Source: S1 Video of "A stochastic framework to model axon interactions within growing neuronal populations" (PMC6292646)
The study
The authors build a 3D mathematical model of axons growing together in a confined space, and set its parameters from real Mushroom Body γ neurons of the Drosophila brain. These neurons are remodelled during metamorphosis, when their adult axonal trees form in the medial lobe.

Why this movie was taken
The authors filmed maturing brains live to see how branches arise, so that branching could be put into the model. It shows a single wild-type γ axon in the medial lobe of a pupal brain, at the 30 h APF (after puparium formation) stage. The neuron is labelled with GFP by the MARCM technique (hsflp122, tub GAL-80; FRT19A; 201Y GAL4, UAS cGFP); GFP is shown in white on black, and surrounding unlabelled cells are not visible. Single panel; one frame every 5 min; the printed clock runs from 0 to 860 min. Scale bar 5 µm. The caption does not say whether frames are projections, nor which way the midline lies.

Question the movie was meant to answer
How do the axon and its branches behave over time, and do branches differ in length or dynamics?

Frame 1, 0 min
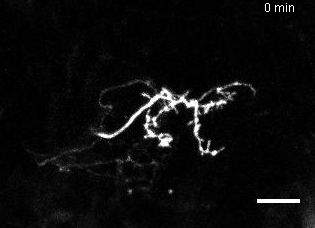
This γ neuron is rebuilding its axon inside the medial lobe. From other work, γ neurons prune their larval axon branches in early metamorphosis, then regrow from about 24 h APF into the adult medial lobe [PMC7197873]. At 30 h APF, regrowth should therefore be under way. Growth cones and filopodia explore by actin assembly, and a branch usually lasts once microtubules enter it. Unlabelled sister axons surround this one, so its branches probably extend, stall or retract partly according to the space and contacts they meet. The movie tests how branches arise and whether some behave differently from others.

The axon already carries a branched arbor. A thick, smooth shaft, probably its proximal part, gives way after roughly 9 µm to a knobbly stretch from which several branches leave. Two distal branches run on from its end, one arching for about 7 µm and a straighter neighbour of about 5 µm. A third runs about 6 µm and ends in a fork of fine twigs; a fourth curls back to a bright, compact swelling, perhaps a growth cone or varicosity. Micrometre-long spikes on all of them resemble filopodia or new branches. Branch lengths thus already differ, but one frame cannot show which are growing. The faint, thin processes beside the arbor may be finer branches, out-of-focus parts, or another weakly labelled neuron.

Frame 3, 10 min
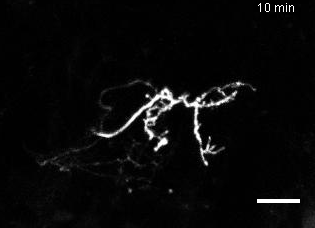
The γ axon is exploring with its terminals while its shaft stays put. On the forked branch, a new tip pushes about 1.3 µm beyond the fork within the first 5 min, then stops advancing and thickens, ending in a small bulb, while the side twigs persist and another short one appears between them. The fork's bright swelling shrinks as this happens, so membrane and cytoplasm may be moving into the new tip.

The swelling on the curled branch now looks more like a growth cone than a fixed varicosity: it sends out a thin process, which then shortens and thickens as the swelling elongates toward it. Elsewhere, several spikes vanish, including most along the lower distal branch, which becomes smoother and reaches farther. Such turnover within minutes fits actin-based filopodia, most withdrawing and a few consolidating, perhaps through microtubule entry, which cytoplasmic GFP cannot show. Twigs tilting in depth could mimic some losses.

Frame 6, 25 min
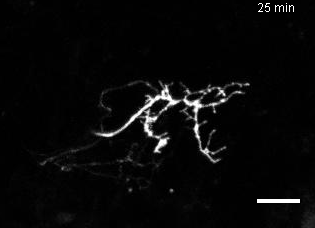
The γ axon replaces its tips rather than simply lengthening them, and sprouts along its branches as well as at their ends. On the forked branch, the bulb-tipped process withdraws to the fork by 15 min. By 20 min another tip has grown nearly 3 µm from the same place but at a new angle, then shortens slightly. So the thickening I read earlier as possible consolidation did not stabilise that tip. The fork's swelling returns with the withdrawal and shrinks with the regrowth, supporting the idea that membrane and cytoplasm shuttle through it, although a tilt in depth could mimic part of this.

One side twig lengthens to roughly 2.5 µm and holds. Of the two distal branches, the straighter extends by about 1 µm while the arched one's tip pulls back slightly, so the tips are not moving in step. A flank twig of the arched branch also spans to its neighbour and meets or overlaps it, without either branch collapsing, so sister contact, if real, is tolerated here. Several new spikes, probably filopodia, emerge from the knobbly stretch and branch sides, and some last at least 5 min. The curled branch's growth cone keeps probing without advancing.

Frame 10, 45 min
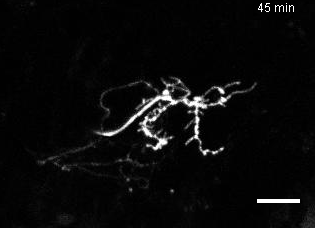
The γ axon is trimming its forked branch to a single tip while it sprouts elsewhere. The longer side twig, which I described as holding, shortens by 35 min and is gone by 40 min. The fork's main tip shrinks more gradually and is lost by 45 min, leaving one side twig that stays about the same length but becomes beaded. The survivor may be gaining membrane or cytoskeletal support from its lost siblings, but its failure to lengthen argues against simple transfer into growth. Meanwhile, a side twig of about 1.5 µm stands on the same branch at 30 min, is gone at 35 min, and is back near the same site at 40–45 min. Losing tips does not shut down sprouting nearby, and a site that has just withdrawn a filopodium may be able to sprout again.

The two distal branches exchange roles: the straighter, lagging one first pulls back, then advances roughly 2 µm from 30 to 45 min, while its neighbour retracts about 1 µm after 35 min. This could reflect competition for shared material or independent local cues. Fine processes also lengthen above the knobbly stretch, and the curled branch grows denser spikes without its growth cone advancing.

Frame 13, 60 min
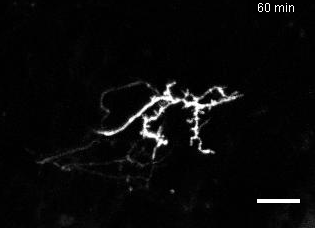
The γ axon is pulling back much of its outer arbor while the curled branch pushes out a new tip. Both distal branches retreat steadily: one by roughly 2 µm, while the other loses its thin tip by 60 min. Because they now shorten together, the simple competition I suggested earlier looks less likely; a shared drop in supply or similar local cues would fit better. The second branch's swelling meanwhile elongates until it meets or overlaps its neighbour, though this view cannot establish contact.

The curled branch's growth cone finally advances, sending a process that reaches nearly 2 µm by 55 min and then slows, while its opposite spike disappears by 60 min. The process heads along a faint fibre already visible, which may guide it or simply overlap.

The forked branch's beaded survivor holds until 55 min, then shortens by about 1 µm and thickens, so beading did not mark lasting stability. The newer side twig also shrinks, while another thin one sprouts opposite. Beside the knobbly stretch, the fine processes collapse, but a thicker stub remains, a possible nascent branch.

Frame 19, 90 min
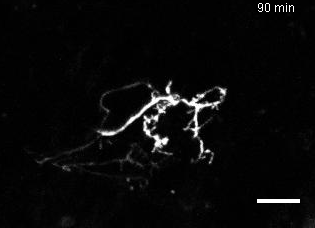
The γ axon keeps pruning one distal branch while its neighbour persists, so the joint retreat I saw earlier, and the shared drop in supply I suggested, do not hold for the whole arbor. The first branch shortens almost steadily by about 2.5 µm, while the second stays about the same length and sprouts fresh twigs from 75 min. By 90 min the two tips touch or overlap; sister contact might promote withdrawal, but most of the loss came first.

The curled branch's 2 µm process collapses into a stub by 70 min, forks, then by 90 min a thin process leaves in a new direction. This weakens the idea that the faint fibre guided it.

The forked branch bursts into short twigs at 70–75 min, probably filopodia. By 85 min one side process reaches about 2 µm, then shortens and thins, while the terminal bulb sprouts a hooked tip.

The stub on the knobbly stretch survives as thin processes come and go around it, making a nascent branch more plausible.

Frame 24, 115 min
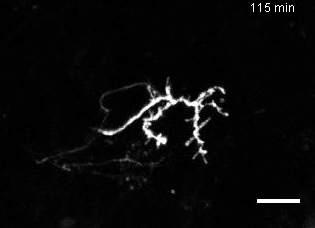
The γ axon now redirects growth by letting a side twig take over from a branch's leading tip. On the distal branch nearer the forked one, the straight tip withdraws while a twig on its flank lengthens from 95 min, leaving a bent branch by 115 min. The two distal tips separate without either collapsing, so even if they touched, contact did not trigger major withdrawal.

The forked branch shows brief surges: a side process reaches about 2.5 µm by 100 min, falls to roughly 1 µm, then partly recovers. Its hooked tip collapses to a bulb by 95 min, which splits into two twigs by 115 min. A faint oblique process shortens but thickens, perhaps gaining cytoplasm, though refocusing could look similar.

The curled branch loses its new process within 5 min, and its growth cone probes, then compacts. The stub keeps its thick base while a thin tip regrows to about 2.4 µm, strengthening the nascent-branch reading; microtubules may support that base, with actin driving the tip.

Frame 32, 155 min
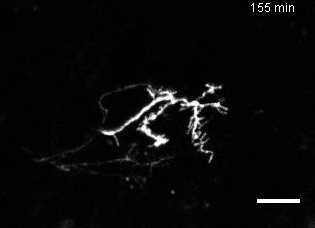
The γ axon shifts from a few long side processes to many short ones on its forked branch, while its arched distal branch draws material into its tip. By 130 min the forked branch is sparsely twigged and thin just before its tip. One side process reaches nearly 2 µm, and a fine thread spans toward the neighbouring distal branch, though contact is not established; it is lost by 140 min. By 150–155 min a comb of spikes, mostly about 1 µm or less, covers the shaft while the hooked tip survives at similar reach. This burst suggests local, episodic actin-driven sprouting, probably filopodial, independent of tip advance.

The arched branch loses its drooping tip after 135 min, shortening by about 1 µm. By 155 min it is a spiky clump on a thin, beaded link, as if its cytoplasm were being withdrawn from the shaft, although a dip in depth could thin it too.

The curled branch sends out a process of nearly 3 µm by 130 min that holds until 140 min and has collapsed by 145 min, so exploration adds no lasting length. The nascent-branch reading of the stub weakens: its upright tip disappears by 155 min, replaced by sideways twigs. The smooth proximal shaft appears to sprout a spike of about 1.3 µm from 150 min, suggesting that older axon can also initiate side processes.

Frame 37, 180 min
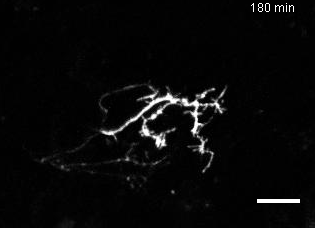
The γ axon clears the comb from its forked branch while extending the hooked tip. Most shaft spikes are gone by 165 min, and over the same 10 min the tip gains about 1 µm, then holds to 180 min. I called sprouting independent of tip advance; this timing allows that actin or membrane is freed for the tip, though one coincidence cannot show it. Exploration does not stop: a side process reaches about 2.5 µm by 170 min and collapses within 5 min, and short spikes gather on the swelling behind the tip.

The arched distal branch keeps shortening, to about 2.4 µm at 180 min. At 170 min its terminal clump seems cut off from the axon, but the link is visible again by 175 min, so it had thinned or dipped out of focus rather than broken. Gradual shortening fits retraction better than fragmentation.

The proximal shaft's spike lengthens to about 2 µm at 160 min, shortens, regrows at 170 min, then shrinks to a stub, so older axon can sprout without keeping the branch. The curled branch's growth cone withdraws one process and sends a roughly 1.8 µm one another way. The straighter distal tip forks, and one twig reaches about 2 µm. A backward-pointing twig on the knobbly stretch survives from 165 min, keeping a nascent branch there possible.

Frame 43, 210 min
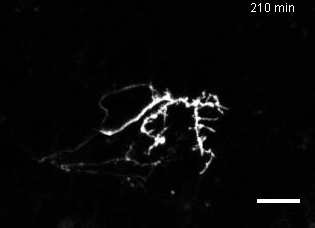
The γ axon has nearly eliminated its longest original branch: the arched distal branch, about 7 µm at the start, shrinks to a bulb-tipped stub of about 1.2 µm by 195 min, and only short twigs re-sprout from it. This loss by stepwise shortening, with no fragments left behind, suggests retraction into the axon. Its straighter neighbour's twig extends until 200 min, then withdraws.

The forked branch keeps its hooked tip while turning over almost everything along the shaft behind it. A long oblique process collapses from 185 to 190 min, a comb of short spikes returns by 195–200 min, and by 210 min fewer, longer side processes remain, two reaching roughly 2–2.5 µm. The tip barely advances or retreats throughout, so my suggestion that clearing the comb frees material for it gains no support. The branch also loses its kink and straightens, perhaps through tension or microtubule support, though a change in depth could contribute.

The knobbly stretch loses its backward twig by 205 min, after it briefly forks; at least 35 min of survival did not make it a branch. The proximal shaft's spike regrows once, then disappears by 200 min. The curled branch's bend briefly extends a process of about 1.5 µm at 195 min, and its growth cone swaps one process for another of nearly 2 µm.

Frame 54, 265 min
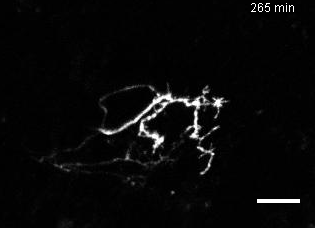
A faint neurite grows in toward the γ axon's forked branch: its end advances by about 4 µm from 210 to 265 min, first meeting or overlapping a side process of the forked shaft at 230 min and then reaching the upper shaft's spikes by 260–265 min. It may be a neighbouring axon or a thin branch of this neuron, and part of the gain could come from rising into focus.

The forked branch keeps its hooked tip in place while the shaft behind it thins and bends. It kinks again from 230 min, so the straightening I tied to tension or microtubules did not last. By 255 min a thin, looping segment separates the upper shaft from the tip, and by 265 min only a faint link remains. Cytoplasm may be draining from this neck, perhaps before the tip is severed, but dipping out of focus could mimic a gap. A side process of more than 2.5 µm leaves near the neck, so sprouting continues there.

The straighter distal branch loses most of its shaft twigs by 230 min and is thin behind a compact, spiky tip by 265 min. A roughly 2 µm spike rises from the arched branch's old base at 240–255 min, then shortens, so the retracted branch is not rebuilt. The curled branch's growth cone alternates between sprouting and compacting without lasting advance.

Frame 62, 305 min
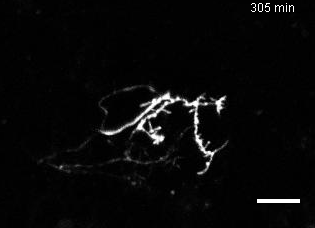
The γ axon reinforces its forked branch instead of severing it. The neck that had faded looks bridged by 270 min. By 300–305 min it is a thick, nearly straight shaft leading to the hooked tip, so my suggestion that cytoplasm was draining before severing was wrong. The neck had either dipped out of focus or refilled. The hook's bend and end shift by no more than about 1 µm, so the tip is probably anchored while the shaft behind it takes a more direct path, perhaps under tension or with microtubules extending through it.

Side processes still turn over: the one near the neck is gone by 280 min, and another lasts only from 280 to 285 min. A thin process of over 2 µm leaves the hook's bend at 290 min, is gone at 295 min and is back by 305 min, so this site sprouts repeatedly rather than holding one process.

The faint neurite still touches or overlaps the forked shaft's spikes to 290 min, then pulls back by roughly 2 µm, while the shaft sends a process of about 2 µm its way at 295–305 min. The straighter distal tip's hanging twig shortens by 290 min and returns by 305 min. The curled branch's growth cone does not advance, but a process of nearly 2 µm leaves its bend by 305 min, close beside the proximal shaft.

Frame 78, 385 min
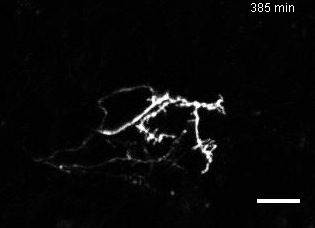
The γ axon now concentrates sprouting at its tips while its main shafts hold their course. On the forked branch, the process from the hook's bend is reduced to short spikes by 320 min. The bend stays active, though, and by 385 min it bears a dense tuft while the shaft above is almost bare. This fits a local zone of actin assembly beside a probably microtubule-supported shaft, and the hook itself still barely moves.

The faint neurite advances again. A mid-shaft process of about 2 µm meets or overlaps it at 330–350 min, then is gone by 360 min, so any contact did not stabilise that process. The neurite itself holds on, reaches or overlaps the forked shaft at 375 min, and ends just over 1 µm short of it by 385 min.

The straighter distal tip keeps reorienting its spikes without advancing, yet the shaft behind it is thicker by 385 min, perhaps refilled with cytoplasm. The last twigs at the arched branch's old base are gone by about 325 min, leaving a single distal branch. The process at the curled branch's bend, about 2 µm at 315 min, is gone by 330 min. That branch's growth cone compacts by 345 min, extends and shortens a process at 355–370 min, then sends out a thin one of nearly 2 µm by 385 min.

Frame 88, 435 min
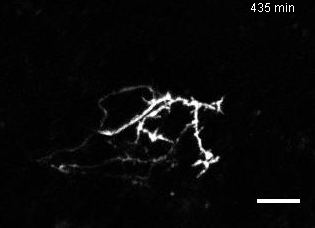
The γ axon rebuilds the forked branch's tip into a broader growth cone instead of extending the hook. The tuft collapses by 395 min, regrows sideways spikes by 400 min and compacts again. By 435 min a swelling bears three diverging arms of roughly 1–1.5 µm. The branch's reach changes by less than 1 µm, so this anchored end is probably re-sampling directions through local actin assembly.

Between 410 and 420 min the faint neurite's end again comes to meet or overlap this branch's shaft, closing a gap of about 1.4 µm, and now stays through 435 min, looking more continuous than at its earlier approaches. A side process from the shaft may help bridge it; true contact, or its effect, cannot be established here.

The curled branch's process withdraws by 400 min, and after further attempts another regrows to nearly 2 µm by 435 min, where its tip also meets or overlaps the faint neurite. A new process of about 1.5 µm leaves its bend, where one stood at 305–325 min, so that bend may favour sprouting. The straighter distal shaft is thinner again from 420 min as its tip splays, so the refilling I suggested did not last.

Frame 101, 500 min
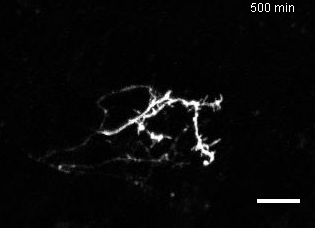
The γ axon collapses its broadened growth cone back to a single thick tip, so re-sampling again adds no length to the forked branch. Its arms multiply to several lobes and spikes by 455 min, but by 470 min the end is compact with one main downward process. By 500 min it has become a stout, curled terminal ending in a bulb, about 1.5 µm short of the earlier arm's reach. The actin-rich arms probably withdraw into this core. A side process of nearly 2 µm now leaves behind the curl, and brief spikes on the upper shaft at 480–495 min are mostly gone.

The faint neurite's apparent contact with the shaft holds until about 460 min but is not lasting: its end separates by 480 min, comes close again at 490 min, then sits about 1 µm away. Any adhesion was therefore probably weak.

The curled branch's long tip process keeps meeting or overlapping the same neurite until 450 min, then withdraws by 460 min; briefer, thinner ones follow, gone by 475–480 min. So this second apparent contact, about 15 min long, did not hold the process either. Its bend process is lost by 455 min, and its link to the growth cone thins by 500 min, or dips in depth. The straighter distal tip reshapes without advancing.

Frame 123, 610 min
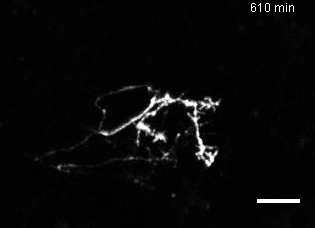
The γ axon again rebuilds its forked branch's terminal without lengthening the branch, whose lowest reach stays within about 1 µm. The stout curl loosens into several arms by 540–555 min, and by 565–575 min two strands enclose a gap and meet or overlap below; a knotted mesh remains at 610 min. Sister arms may touch here, but overlap in depth could look the same. Just behind this tip, one process of up to 2 µm stands from 510 to 530 min, fluctuating in length; another holds near 1.3 µm from 560 min, reaches about 2.6 µm at 590–595 min, then shortens again by 600 min. Both last longer than a single probe, yet neither keeps its length, fitting filopodia without lasting microtubule support.

The curled branch's thinned link is thick again by 515–520 min, so it had refilled or returned to focus rather than begun to break. A process of about 2 µm leaves its bend by 585–590 min, briefly shortens, and stands again at 605–610 min. Its growth cone's thin processes meet or overlap the faint neurite at 585 and 605 min but withdraw each time.

The straighter distal tip extends a process of about 2 µm at 505–515 min, and again to 555 min, then withdraws and splays into short spikes with no net gain. The faint neurite reaches or overlaps the forked shaft at 590–595 min but pulls away by 610 min, again suggesting no lasting adhesion.

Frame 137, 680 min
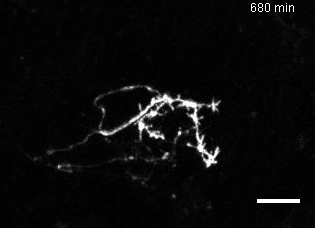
The γ axon gathers its forked terminal back into a core and then regrows stouter arms, again without lengthening the branch. The mesh narrows from 620 min and its gap is no longer evident by 655 min, so the sister arms probably merge into alignment or one withdraws. One arm shoots about 1.3 µm beyond the usual reach at 630 min and is gone 5 min later. By 680 min thick arms of about 1 µm splay from the same anchored end. Just behind it, spikes burst out at 645 min; most withdraw, but one of roughly 1.3 µm seems to last to 680 min. That matches the longer-lived processes there earlier, which did not make a branch.

The upper shaft extends a process toward the straighter distal tip at 620 min; the two meet or overlap, but it is gone by 625 min. Short spikes then cluster on that shaft and thin out by 680 min. The distal tip condenses into a star on a thin neck.

The curled branch's bend process withdraws almost completely at 640–655 min, then a process of about 1.5 µm stands at the same site from 660 min. This looks like renewed sprouting at a favoured site rather than one stable branch so far. The growth cone splits, combs and elongates without net advance. The thick proximal shaft appears to sprout a spike of about 1 µm by 670 min. The faint neurite withdraws at 645–655 min, then nears the forked shaft again.

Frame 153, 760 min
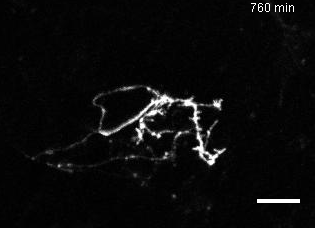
The γ axon keeps its main branches anchored while its clearest new candidate branch fills out. The process at the curled branch's bend, standing since 660 min after sprouting there before, lengthens to about 2 µm by 720 min and, though slightly shorter by 760 min, is thick and bears side twigs. Its GFP signal nearly doubles from 690 to 750 min while that of the neighbouring growth cone falls by roughly a fifth, so material may be shifting from cone to side process, although a change in depth could contribute. Persistence and thickening would fit microtubule entry, which GFP cannot show. The proximal shaft's spike, by contrast, reaches about 2 µm at 695 min and is gone by 700–705 min.

The growth cone narrows and from 745 min sends out a thin process that by 760 min meets or overlaps the faint neurite, perhaps using material from its core. The neurite's own end meanwhile stays close to the forked shaft or overlaps it.

The forked terminal compacts by 705 min and reopens with one arm of about 2 µm, without lengthening the branch. The spike behind it, which I noted as longer-lived, is gone by 685 min. The upper shaft sprouts spikes again at 720–735 min, and a roughly 3 µm process rises near the terminal between 745 and 760 min. The straighter distal tip extends a spike at 710–715 min, then compacts into a tuft without net advance.

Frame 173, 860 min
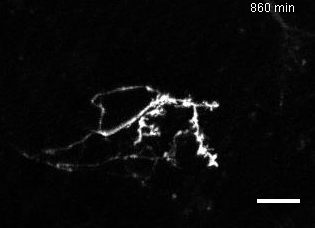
The γ axon ends the movie with its main branches anchored and its bend process still standing, now the strongest case for a new branch. That process stays mostly 2–2.5 µm long, reaches about 3 µm at 830–835 min, where its tip nears or overlaps the faint neurite, then shortens again. It sheds most side twigs by 860 min, but its thick stem remains. Standing for about 200 min since 660 min, it far outlasts most side processes, so microtubules have probably entered it. The neighbouring growth cone keeps thinning to about 810 min, as if the side process were taking over. At 825–830 min, and again from 840 min, a sideways strand joins or overlaps the two, so their connections are uncertain.

Elsewhere, exploration leaves no added length. The growth cone's thin process is gone by 775 min, so any contact with the faint neurite was brief, while the neurite's own end stays at or within about 1 µm of the forked shaft. On that branch, the 3 µm process shortens by 780 min and its remnants are lost over the next half hour or so, while the terminal fans out at 810–825 min, then compacts into short lobes. The straighter distal tip likewise re-sprouts and condenses. A spike near the knobbly stretch at 785–795 min is gone by 825 min. Branches thus differ mainly in persistence: a few stable shafts carry many short-lived, probably actin-driven processes.

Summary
This γ axon keeps a stable backbone while its terminals explore by repeated extension and withdrawal. The thick proximal shaft, the forked branch and the curled branch's root persist from 0 to 860 min. Spikes and twigs of about 1–3 µm mostly come and go within 5–40 min, consistent with actin-driven filopodia. The longest original branch is eliminated: the arched distal branch, about 7 µm at 0 min, thins and condenses from 140 min, is a stub of about 1.2 µm by 195 min and leaves no twig by about 325 min. Its straighter neighbour loses several micrometres between 45 and 90 min, then holds. The forked branch advances its tip by about 2 µm by 210 min, then rebuilds it from hook to tuft, curl, mesh and lobes, ending only about 1.5 µm beyond its start. The curled branch's growth cone probes throughout without net advance and thins late, while its bend, which sprouted processes at 195, 305–325, 430–450 and 585–635 min, bears one that stands from 660 min to the end. A faint neurite grows about 4 µm toward the forked branch between 210 and 265 min. Microtubule entry probably separates lasting branches from transient ones, but GFP cannot show this; in other γ neurons, losing cofilin keeps microtubules out of axon tips and branch points and impairs branching [PMC7197873].

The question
The movie answers this partly. It shows processes arising from shaft sides and bends as well as at terminals, and most then withdraw. Branches do differ: main branches several micrometres long last for hours (0, 210, 860 min), whereas short side processes turn over, as 90 and 210 min show. Length does not guarantee survival, since the longest branch is the one eliminated (0, 155, 195 min) while the forked branch persists. The bend process at 860 min suggests that a few side processes may mature. In cultured mouse hippocampal neurons, too, branches born from filopodia outlast those from growth-cone splitting [PMC8714070]. However, this is one axon, depth and overlap hide some events, and the movie alone cannot establish distinct branch classes or the sisters' influence.

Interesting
1. Spikes appear along the forked shaft in a marked burst at 150–155 min, largely cleared within about 10 min; smaller combs at 75 and 200 min hardly exceed the usual fluctuation. This could reflect pulses of local actin or calcium signalling. I am fairly sure of the first burst, unsure of any rhythm and of the cause. Imaging LifeAct with GCaMP, with automated spike counts, would test it.

2. The curled branch's bend sprouts at least five times near one site before a process stays (195, 305, 435, 590, 660–860 min), and the neighbouring growth cone dims as the last one fills. It may mark a site of repeated actin assembly that finally captures microtubules. I am fairly sure of the repeated sprouting, less sure that material is transferred, because depth also changes the signal. EB1-GFP with a membrane marker, plus laser ablation of such processes, would test it.

3. The faint neurite grows to the forked branch, pulls back around 300 min, returns, and from about 400 min mostly stays within about 1 µm of the shaft, apparently touching and separating (430–460, 490, 590, 750, 860 min). The curled branch's processes also meet or overlap it at 435–450, 585, 605 and 760 min and withdraw each time. It runs back toward the same region as the faint continuation of the proximal shaft, so it may be a neighbour or a thin branch of this neuron; I am unsure which. Repeated brief contacts would fit weak adhesion or contact-induced withdrawal. Two-colour labelling with super-resolution imaging would separate these readings, and adhesion-molecule knockdown would test the role of contact.

